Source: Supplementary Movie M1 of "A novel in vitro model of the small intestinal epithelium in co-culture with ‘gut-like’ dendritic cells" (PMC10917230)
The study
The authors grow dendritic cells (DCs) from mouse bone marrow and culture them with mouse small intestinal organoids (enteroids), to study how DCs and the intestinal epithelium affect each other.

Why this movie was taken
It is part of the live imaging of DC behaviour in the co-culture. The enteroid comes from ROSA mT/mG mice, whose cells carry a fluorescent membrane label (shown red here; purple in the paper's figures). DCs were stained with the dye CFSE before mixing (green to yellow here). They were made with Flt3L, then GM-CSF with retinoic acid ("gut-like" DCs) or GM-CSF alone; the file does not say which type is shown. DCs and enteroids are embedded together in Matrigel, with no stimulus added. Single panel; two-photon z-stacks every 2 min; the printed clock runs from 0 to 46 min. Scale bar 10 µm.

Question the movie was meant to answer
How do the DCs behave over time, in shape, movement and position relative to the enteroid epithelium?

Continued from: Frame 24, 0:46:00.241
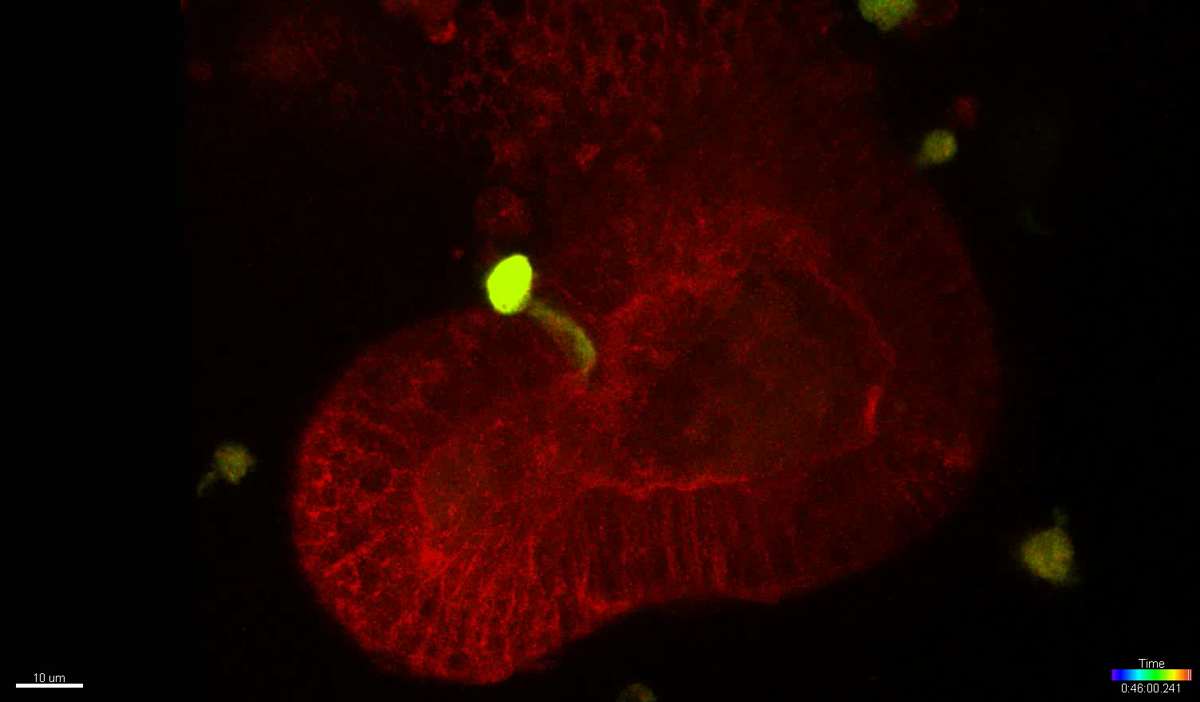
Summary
Isolated DCs in Matrigel lie on the basal side of a closed, polarised enteroid, as they would beneath the epithelium in the gut. With no added stimulus, they continually extend and retract protrusions, probably through actin assembly and actomyosin contraction. Most stay almost in place. One gel DC migrated about 10 µm by 6 min and then stalled, and another repeatedly reset its polarity. At the enteroid's far end two CFSE-positive bodies, probably two DCs, stayed in contact from 4 to 22 min.

The CFSE-rich DC at the bud margin held a long process over the epithelium throughout. Its tip reached about 11 µm past the elbow at 10–12 min as a faint veil, shortened at 14, re-formed at 16 and withdrew by 20. It reached 10 µm again at 30 as a narrow rod and retracted by 34, leaving the shaft. The shaft's end slipped back about 3 µm by 42 min, and a faint new tip appeared at 46. Adhesion or confinement probably holds this foothold while the tip samples its surroundings. The irregular DC moved over the bud by 18–24 min, then faded from view. The epithelium kept its architecture, though shifts in the section changed which cell outlines were visible.

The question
The movie answers the question partly. Shape is clear: DCs remodel within 2–4 min, both at the epithelium and in the gel (0–12, 24–36 and 44–46 min). Movement is mostly local, with brief steps by the migrant (2–6 min) and the irregular DC (16–24 min); Matrigel itself may limit travel, as it hindered DC migration to human gastric organoids [PMC8450338]. Position is partly resolved: the CFSE-rich DC stays at the bud with its process overlapping the epithelium in every frame, but neither entry between cells nor lumen sampling is demonstrated. Gut DCs can enter small-intestinal epithelium in vivo [PMC8751639], so entry is plausible but needs depth information. DCs that appear, vanish and return (14–46 min) show that depth and the edge of the view limit tracking. With one enteroid, few DCs and unknown DC type, the movie cannot show attraction to epithelium or a gut-like phenotype.

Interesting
First, the CFSE-rich DC's body and process tend to change size in opposite directions, most visibly from 20 to 36 min, suggesting cytoplasm is pumped into a held process. Frame to frame over the whole movie the inverse relation is moderate (rank correlation about −0.5) and disappears if the bulge is counted as body. Confidence is low to moderate, because the body signal is saturated and sections shift; the pattern is not seen at 42–46 min. Unsaturated volumetric imaging with a myosin II inhibitor would test it.

Second, the process renews its tip from a lasting shaft. Persistence is well supported, but its cause is not: integrin adhesion, an epithelial groove or a gap between cells could all hold it. Three-dimensional reconstruction with laminin and tight-junction labels would locate it, and integrin blockade would test adhesion.

Third, small membrane-label-positive bodies lie beside three DCs: one at the enteroid's far end and a larger one near the CFSE-rich DC, both from 0 to 46 min, and a round one touching a DC that enters the view after 22 min. They could be shed epithelial material available for uptake, but no engulfment is visible and proximity may be chance, so confidence is low. Three-dimensional tracking with a cell-death dye and a pH-sensitive cargo label would test uptake.

